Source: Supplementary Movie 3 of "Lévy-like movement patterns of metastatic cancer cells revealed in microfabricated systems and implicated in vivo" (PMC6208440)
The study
The authors film single cancer cells moving along narrow adhesive lines and compare the movement statistics of metastatic and non-metastatic cell lines from prostate cancer, breast cancer and melanoma. A step is defined as travel in one direction until the cell reverses.

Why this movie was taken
It is an untreated example of PC-3M, the metastatic prostate line, paired with a movie of non-metastatic PC-3 cells. Single panel, greyscale, with no fluorescent marker described; the methods give phase-contrast optics with a 10x objective. The lighter horizontal band is the microtrack, 20 µm wide, etched through gold to glass and coated with laminin or laminin 5. The dark areas above and below are gold with a coating that prevents cell adhesion. No chemical gradient is applied. No clock or scale bar is visible in the frames seen. The description gives a length of 10 h and the methods give 3-min intervals, but 321 frames at 3 min would be 16 h, so the timing is uncertain.

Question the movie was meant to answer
How does a PC-3M cell move along the line over time, and when, if at all, does it change direction?

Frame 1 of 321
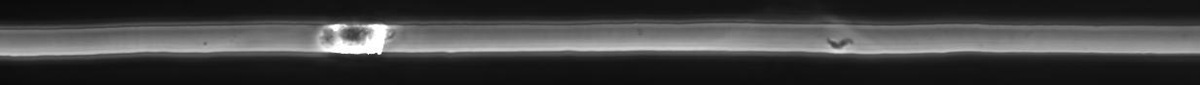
A single PC-3M cell sits on a laminin-coated strip that its integrins can grip, flanked by gold it cannot adhere to, so it has only two ways to go. In crawling cells generally, Rac-driven actin polymerisation pushes out a lamellipodium at the front, new adhesions anchor it to the matrix, and Rho-driven actomyosin contraction pulls in the rear. A cell on a line keeps going while one end dominates, and reverses when the front collapses and the old rear takes over. With no gradient to steer it, the timing of any reversal should come mainly from the cell's own polarity machinery, and the length of each run is what the experiment measures.

At the start the cell spans the full track width and is roughly two to three times as long as it is wide, so the strip is already confining its shape. Most of its body is strongly phase-bright with a darker interior, which suggests it is thick and contracted rather than flatly spread. The two ends differ: toward the shorter stretch of track the cell thins into a rounded granular lobe about half a track width long, while the end facing the longer stretch is steep and blunt, with only a small, faint extension. Either could be an early protrusion, but a single frame cannot establish polarity or movement. No other cell is evident, and the enlarged stretch of track is cell-free, so contact with a neighbour is unlikely to be influencing it now.

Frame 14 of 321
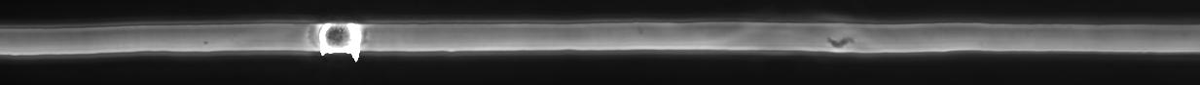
The cell contracts into a compact body and shifts toward the shorter stretch of track, with its opposite end withdrawing like a rear. That end pulls in by nearly one track width, fastest in the first few frames and then more slowly, while the darker interior becomes round. Rho-driven actomyosin tension and release of adhesions at that end would explain this, though neither is visible here.

The other end goes forward from the start. The granular lobe there thins into a narrow, faint margin that stays ahead of the bright body, and the body's own leading edge advances slowly behind it, gaining about 5 µm by frame 10 and nearly twice that by frame 14. The darker interior moves the same way by about 12 µm. The cell is therefore shortening and travelling at once: the rear covers about twice the distance of the front, and the margin is probably a weak lamellipodium becoming the front.

The faint extension toward the longer stretch noted earlier did not become a front. Rounding before mitosis could look similar, but the persistent margin and steady drift favour slow crawling.

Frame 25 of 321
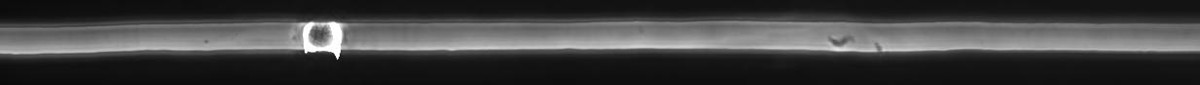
The cell is now translocating as a unit, continuing its first run toward the shorter stretch of track without a reversal. Front and rear advance together at a fairly even pace, covering just over half a track width (roughly 11 µm), while the body shortens only slightly. Displacement now comes mainly from whole-cell travel, unlike the earlier contraction. Balanced protrusion at the front and actomyosin-driven release at the rear would probably produce this, with one polarity axis staying dominant.

The body stays compact, bright and rounded, so the cell advances without spreading into a long lamella. A thin, faint margin persists ahead, but a similar dark band follows the rear, so part of it may be a phase halo; calling it a lamellipodium remains tentative. The pointed rear corner moves with the body and does not stretch, giving no sign of a firmly anchored tail. Sustained travel further weakens the mitotic-rounding alternative, though it does not exclude it.

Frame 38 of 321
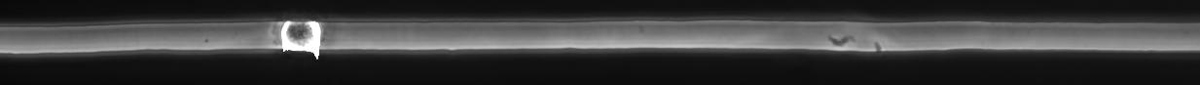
The PC-3M cell extends its first run toward the shorter stretch of track, still without reversing, so the polarity it established earlier has persisted. Front and rear each advance about three quarters of a track width (roughly 15 µm), at a pace similar to or slightly faster than before. The body lengthens by only a few per cent around frame 34, then shortens again. Protrusion and rear release therefore stay closely matched, rather than alternating in large stretch-and-snap cycles.

The cell remains thick and rounded, with its darker interior slightly forward of centre and less circular than before. Weak, quickly renewed adhesions with steady actomyosin contraction could produce this compact gliding, but neither is visible. The faint margin ahead now looks more like curved fringes parallel to the bright edge, so the lamellipodium proposed earlier has weaker support; a thin one could still be hidden by the halo. Continued directed travel without division makes mitotic rounding less likely still.

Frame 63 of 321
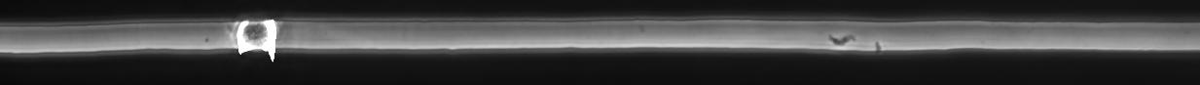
The PC-3M cell continues its first run toward the shorter stretch of track, so its polarity is holding. It covers about one and a half track widths (roughly 30 µm) at an average pace close to the previous interval's.

The advance is uneven: the front almost stops between frames 42 and 46 while the rear catches up slightly, then the front moves ahead and the body lengthens by several per cent. Between frames 58 and 60 the whole body slips back by about 2–3 µm, and it then advances again and shortens by frame 63. This is a mild stretch-and-shorten rhythm on top of the gliding, probably from protrusion and rear contraction briefly falling out of step. Both ends shift together in the slip but no protrusion leads at the rear, so it looks more like a brief loss of grip at the front than a rear competing to become one.

An irregular faint patch lies ahead of the body at frame 46, just before it speeds up, and again at frame 61 as the run resumes. This partly revives the thin lamellipodium, although halo fringes confuse the view. The darker interior, probably the nuclear region, sits slightly forward with thicker cell material behind it, and the pointed rear corner is carried along rather than left anchored.

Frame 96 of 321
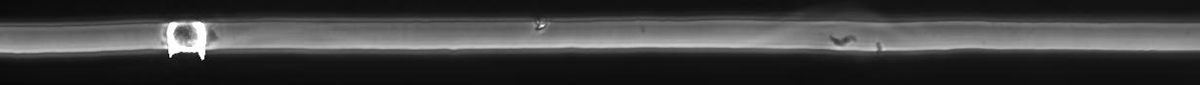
The PC-3M cell carries its first run toward the shorter stretch of track through another two and a half track widths (roughly 50 µm), slightly faster on average, with only brief backward slips. The stretch-and-shorten rhythm returns: the front surges and the body lengthens by about a tenth by frame 74, then both ends slip back by about 5 µm by frame 76, the front more than the rear, before the run resumes. From frame 85 the body keeps a nearly constant length, so its two ends are well coupled, but its advance is jerky, with another backward slip of about 3 µm at frames 91–92.

Faint, irregular patches ahead of the body, clearest at frame 79 and from 93 to 95, fit thin ruffling lamellipodia. A small patch also appears behind the rear at frame 91, just as the body slips back, and a larger one grows there by frame 96. This could be trailing membrane, but its timing favours a weak rear protrusion that is starting to compete with the front.

A matching point now develops at the front corner, so the pointed rear corner noted earlier is not a reliable sign of polarity; halo may contribute to both. No other cell touches this one.

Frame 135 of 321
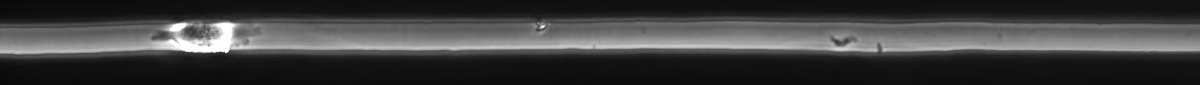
The PC-3M cell ends its long first run and loses a stable front: it changes direction several times before heading toward the longer stretch of track. Its first change comes at frames 96–99, when the body backs up by about 5 µm. It then shuttles on the spot until frame 125, going forward by frame 101, back about 9 µm by 105, forward by 114, back again by 121 and forward once more, in shifts of roughly 5 to 13 µm.

Ruffling patches appear at both ends and their dominance alternates. The patch at the old rear is the larger at frames 97–98 and 102–104, and the one at the old front at frames 100 and 107. The body tends to move toward whichever end has the larger patch, within about one frame, so each patch is probably a small lamellipodium that wins briefly and then collapses. Rac activity may be switching between ends, but this is inferred.

From frame 125 the body moves toward the longer stretch by nearly one track width, led by the old rear. At the old front a dark taper lags behind, suggesting remaining adhesion there. The body lengthens by about 60% over the interval, its granular interior broadens and its corner points shrink, consistent with spreading under opposing pulls. Whether the new polarity lasts remains open.

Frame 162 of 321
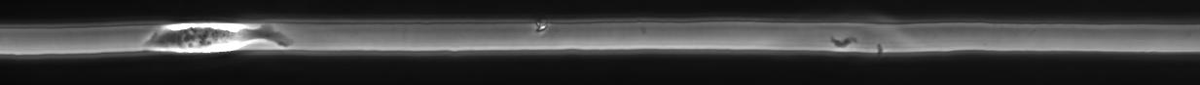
The PC-3M cell's new run stalls early, and the cell settles into a stretched, two-ended state instead of travelling. Its body moves about a third of a track width toward the longer stretch by frame 139. By frame 144 the leading patch has shrunk, while the old front broadens and pushes out again. The old front extends farthest around frame 149 and then eases back slightly, as the other end regrows into a longer, irregular process.

The cell, including its faint extensions, ends about a third longer, but its granular body has drifted back to roughly its starting place. Protrusion at both ends, probably with adhesions holding each, would produce this tug-of-war, with neither end able to suppress the other. The steep bright wall at the end facing the longer stretch disappears by frame 149, so that end has thinned and spread.

The taper I read as a lagging adhesion at the old front could still protrude, so it was not simply a tail. The short back-and-forth shifts of the compact cell have given way to a longer stalemate in a spread one. Mitotic rounding is now unlikely.

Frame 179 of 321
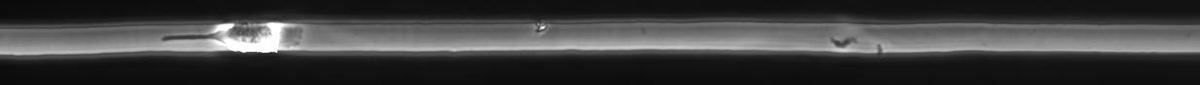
The PC-3M cell breaks its two-ended stalemate and hauls its body toward the longer stretch of track. The old front makes one last push, fanning out by frame 165, then pulls in by nearly one track width by frame 168. It re-extends by about 8 µm by frame 170 and, more weakly, at frame 173, but it narrows each time, keeping only a small flared tip by frame 176. That tip then shrinks and leaves a thin, straight tail.

The granular body travels about one and a half track widths (roughly 30 µm), while the opposite margin gains only about half a width and broadens from a narrow process into a faint, blunt sheet, probably a lamellipodium. So the body is mostly catching up with an already extended front. The tail tip stays nearly still from frame 176 as the tail thins, suggesting lingering adhesion while actomyosin contraction draws the body forward.

The body shortens and brightens, regaining a steep leading wall, so it is probably thickening again. This supports a true reversal, although sustained front advance is not yet shown.

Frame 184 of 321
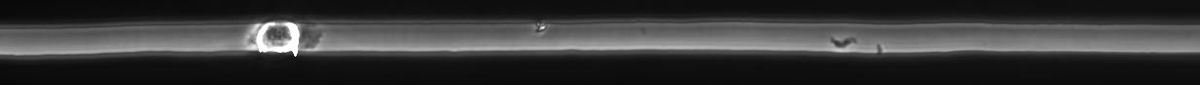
The PC-3M cell releases its tail and moves off toward the longer stretch of track, completing the reversal. The tail, nearly two track widths long, stays almost fixed through frame 181 and its tip thins and fades by frame 182. By frame 183 it has collapsed into a small dark swelling behind the body, and by frame 184 only a faint granular patch remains there. A pull-in of roughly 35 µm within one frame interval suggests that the last adhesions gave way under tension, with elastic recoil and probably actomyosin contraction drawing the tail in. No obvious fragment stays on the track, so breakage is less likely.

The leading sheet advances throughout, about two thirds of a track width, so the sustained front advance missing from my last note is now visible. The front's largest step coincides with the tail's release, as if an anchor had been lost. The body shortens by about a third and its interior rounds up, returning to the compact form of the first run, but this time after a clear stretch-and-snap.

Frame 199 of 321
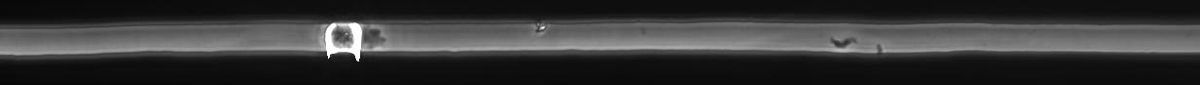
The PC-3M cell sustains its run toward the longer stretch of track, confirming the reversal. Its body covers just over two track widths (roughly 45 µm), about twice the average pace of the first run, while staying compact. The last remnant of the tail is gone by frame 187, so little rear adhesion probably remains to slow it.

The leading sheet, now clearly on one side only, is too irregular and changeable to be just halo, so it is very likely a lamellipodium. It lengthens and fades by frame 191, suggesting thin spreading, while the body follows at its fastest pace. The front then stalls and the sheet shortens to a small, dense patch by frame 197 as the body catches up and slows. A small patch appears behind the rear at frame 197, perhaps a brief rear ruffle, but is gone by frame 199, when front and body are advancing again. This probably reflects a cycle of protrusion, partial retraction and renewal, with polarity retained through the pause.

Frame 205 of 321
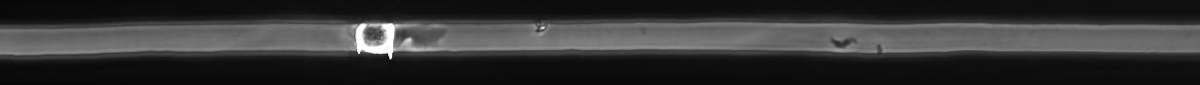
The PC-3M cell renews its leading protrusion and speeds up, continuing its run toward the longer stretch of track. The lamellipodium barely gains on the body until frame 201. It then reaches out as a narrow, irregular tongue along one edge of the track by frames 202–203, and by frame 205 it has filled into a longer, blunter sheet. Its tip advances about two track widths (roughly 40 µm) and the body about half that, so the sheet roughly doubles in length.

This supports the cycle of protrusion and renewal proposed earlier, now in its extension phase. Local Rac-driven actin growth probably started the tongue before spreading sideways. A small bright patch near the sheet's base at frame 205 may be a thicker ruffle or fold.

The body moves faster as the sheet lengthens yet keeps its length, and no tail forms. Rear release is therefore keeping pace, and the new front is probably gaining enough grip to pull.

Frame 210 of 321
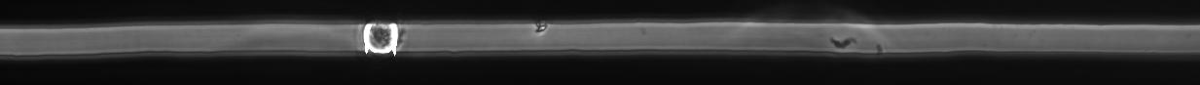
The PC-3M cell loses its leading lamellipodium and stops its run toward the longer stretch of track, then backs up slightly. The sheet's middle clears first, leaving prongs along both track edges at frame 206. It then shrinks to a short ragged fringe by frame 207 and is essentially gone by frame 209. The body still advances about half a track width by frame 207, stalls, then moves back about a third of a width (roughly 6 µm) by frame 210, shortening by about an eighth.

Front collapse therefore precedes the backward movement. The front probably lost actin support or adhesion, while actomyosin contraction compacted the cell; my suggestion that it was gaining enough grip to pull now looks overstated. The rear also shifts backward, so this is more than front retraction, yet no clear protrusion leads that way. A faint patch at the old front in frame 210 could be renewed ruffling or trailing membrane, so a second reversal remains tentative.

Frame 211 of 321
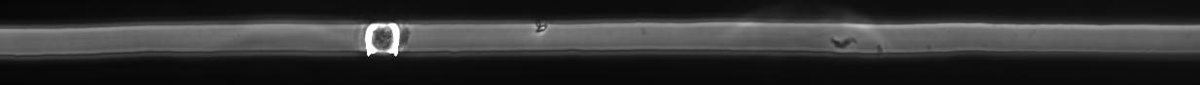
The PC-3M cell stops backing up and probably begins to rebuild its front toward the longer stretch of track. The faint patch at that end fills out across more of the track, and its tip gains about 3 µm. The body shifts the same way by only about 1 µm, close to the limit of what can be measured, and keeps nearly the same length.

The patch grows outward while the body no longer retreats, so renewed ruffling now fits better than the trailing membrane I also considered. Rac-driven actin growth has probably restarted at the old front, and no comparable protrusion appears at the other end. This weakens the tentative second reversal: the backward shift may have been brief recoil after front collapse, with polarity retained.

The bright rim closes further around a rounder interior, so the cell is still thick and contracted. One frame interval cannot show whether the new protrusion will grip and restart the run.

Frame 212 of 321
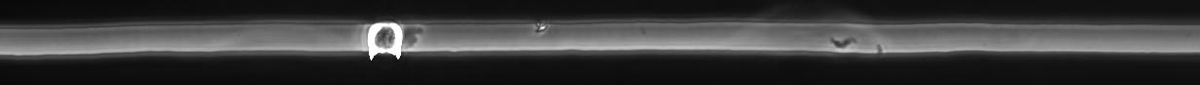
The PC-3M cell extends its renewed front toward the longer stretch of track, so the patch that began rebuilding one frame ago is now a substantial protrusion. Its tip gains roughly half a track width (about 10 µm), several times the previous step, while the body follows by only about 1–2 µm and keeps nearly the same length. The protrusion is dark and irregular and lies nearer one track edge, much like the tongue that preceded the earlier surge. Fast, local Rac-driven actin growth would explain this, with adhesion and traction probably still lagging because the body has barely moved.

No protrusion appears at the opposite end, which further weakens the tentative second reversal; the cell probably kept its polarity through the front collapse. The bright rim also changes shape, but the empty track's edges change brightness at the same time, so this is probably optical and says little about rounding. Whether the new front will grip is still open.

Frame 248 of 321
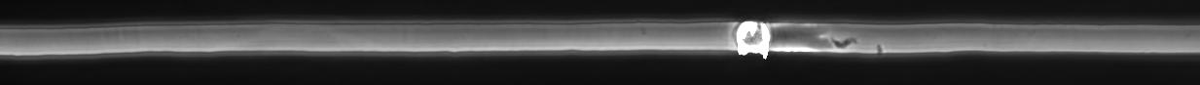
The PC-3M cell's rebuilt front grips, and the cell makes its longest and fastest run yet toward the longer stretch of track, about 12–13 track widths (roughly 250 µm) without stepping back in any frame. It averages about twice the pace of its earlier run this way, so the collapse around frame 210 was a short backward interruption and polarity recovered. A small patch behind the rear at frames 216–222 does not slow it, so a second protrusion need not disturb a strong front.

The lamellipodium reaches about two track widths ahead by frame 218 and stays long. Around frame 236 it peaks at over three widths, narrowed and dark, as the body slows. Its tip draws back by frame 238, and the body then surges by about 10 µm per frame until frame 247, while a sheet two to three widths long is kept ahead of it. During the surge the body shortens by about a fifth and its dark interior brightens, so it is probably thicker and more contracted. This fits front adhesions giving traction while actomyosin contraction hauls the body forward. No long tail forms, so rear release is keeping pace.

The cell also clears a particle from the track: it shifts slightly rearward within the sheet by frame 224, then travels near the body by frame 236. It probably stuck to the membrane and was carried along, possibly with retrograde flow; uptake is unproven.

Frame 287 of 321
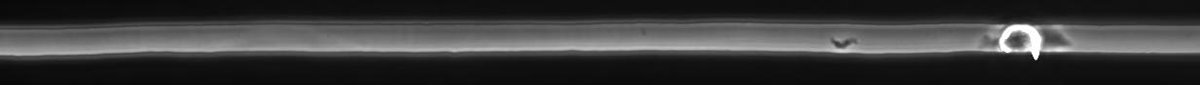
The PC-3M cell continues its run toward the longer stretch of track for nearly nine more track widths (roughly 180 µm), at about two thirds of the previous interval's average pace, until its front collapses and the body stops.

The run is a series of stalls and surges. The lamellipodium's tip meets the larger particle at frames 248–250, and by frames 252–254 most of the sheet has withdrawn. The body stalls and backs up by about 4 µm until frame 255, when the sheet regrows and the run resumes, so polarity again survives a collapse; whether the particle triggered it is unclear. The sheet is over two track widths long at frames 274–281, when the body moves fastest, so a long front again accompanies strong traction. It then stretches to over three widths with a pointed tip at frame 284 as the body slows, and by frame 287 it has pulled back by about two widths while the body stands still.

A patch has grown behind the rear since frame 281. One like it at frames 260–264 did no harm, but this one coincides with front collapse, so polarity may be weakening. The cell passes over the larger particle without shifting it, but a smaller one at the track edge is gone by frame 274, so the cell probably picks up only loosely held material.

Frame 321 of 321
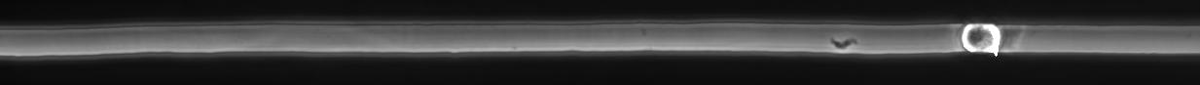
The PC-3M cell ends its long run and loses stable polarity, switching to short back-and-forth steps. The old lamellipodium is gone by frame 289 and the body backs up a little over one track width (about 23 µm) by frame 295, so the rear patch seen at frame 287 did precede a reversal. With protrusions at both ends by frame 298, the body first goes forward again by about 6 µm. The new end then wins, extending a sheet nearly three widths long by frame 304 and slightly longer by frame 306, as the body moves about 30 µm the same way by frame 308.

That sheet collapses between frames 306 and 310, its tip having just reached the particle the cell crossed earlier, and the last 9 µm or so of backward travel comes as it shortens. The opposite end had already begun to regrow, and the body turns and goes forward about 27 µm by frame 314. It then backs up about half a width by frame 319.

Each step is preceded or accompanied by growth at the end it moves toward. Unlike the first reversal, the body stays compact with no stretched tail, so protrusive activity is probably switching between weakly anchored ends. In the last two frames the cell creeps about 4 µm toward the longer stretch, with its main protrusion at that end, and the movie ends with no settled direction.

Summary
The PC-3M cell crawls by protruding at one end, gripping laminin and releasing the other. Confined to a line, it reverses when the opposite end takes over. Times below assume 3 min per frame. A companion MDA-MB-231 movie (260 frames, listed as 13 h) fits that interval, and the listed lengths of this movie (10 h) and its PC-3 partner (16 h, but 212 frames) look exchanged, so about 16 h is likely here.

The cell first contracts, then glides compactly for roughly 120 µm toward the shorter stretch of track until about frame 96 (4.8 h), with a few slips of 5 µm or less. Through frame 125 its compact body shuttles back and forth as protrusions alternate at its two ends. It then stretches into a two-ended stalemate, which it breaks after frame 165. Its tail snaps in by frame 183 (9 h), and it runs toward the longer stretch behind a changeable lamellipodium. After a front collapse and a 6 µm back-up at frames 207–210 (10.5 h), the front regrows and the cell travels roughly 440 µm by frame 287 (14 h), in surges and stalls. From then on it makes steps of about 5–30 µm and ends without a settled direction. Actin protrusion and actomyosin contraction probably produce this, but neither was imaged. Rac's part is uncertain: the study describes MDA-MB-231 cells as keeping their walk type under a Rac1 inhibitor but losing it under an Arp2/3 inhibitor.

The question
The cell alternates long directed runs with periods of indecision, and it changes direction many times. The first long run ends at frames 96–99, followed by turns near frames 101, 105, 114, 121 and 125. The main reversal then wavers through 135–165 and is complete by 183. During the run that follows, it backs up briefly at 207–210 (6 µm) and 251–255 (4 µm). That run ends at about frame 287, with further turns near 295, 298, 308, 314 and 319. It therefore mixes clusters of small steps with a few very long ones, although one trajectory cannot establish a step-length distribution.

The movie answers clearly for the large runs. The step count depends on the smallest shift accepted, and distances carry about 10% uncertainty because the track's width is the only scale. In the partner PC-3 movie the cell stays near its starting place and repeatedly extends either end; these two single cells agree with the contrast but cannot prove it.

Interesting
First, the body moves toward whichever end has the larger protrusion, often within a frame, so steps here seem to be set by competition between ends. A rear patch alone does not predict a reversal: patches at frames 197, 216–222 and 260–264 led to none, while those near 97 and 287 came as the front weakened. Confidence is moderate. In MDA-MB-231 cells, waves of Rho and Rac activity travel from front to rear [PMC7380942]; a Rac biosensor could show whether such waves arrive before a switch.

Second, the cell's pace rises from about 1.3 µm per frame in its first run to 3 after tail release and 7 during frames 212–248, with a surge of about 10 at 238–247 as the body compacts. Stronger polarity or weaker rear adhesion could explain this. The rise is clear; the cause is not. Labelled myosin and paxillin, and speed measurements across many cells, would help.

Third, lamellipodium length does not reliably predict traction: long sheets accompany fast travel at frames 238–247 and 274–281, but sheets over three track widths long collapse after frames 284 and 306 and a turn follows. Adhesion may be the limiting step; on laminin, other cells expressing α6β1 integrin adhere more weakly and transmit less force to the substrate [PMC3391238]. The sheets that withdrew after frames 250 and 306 had also just touched the same particle, which may be coincidence. Confidence is moderate; traction force microscopy with labelled actin and adhesions could test it.

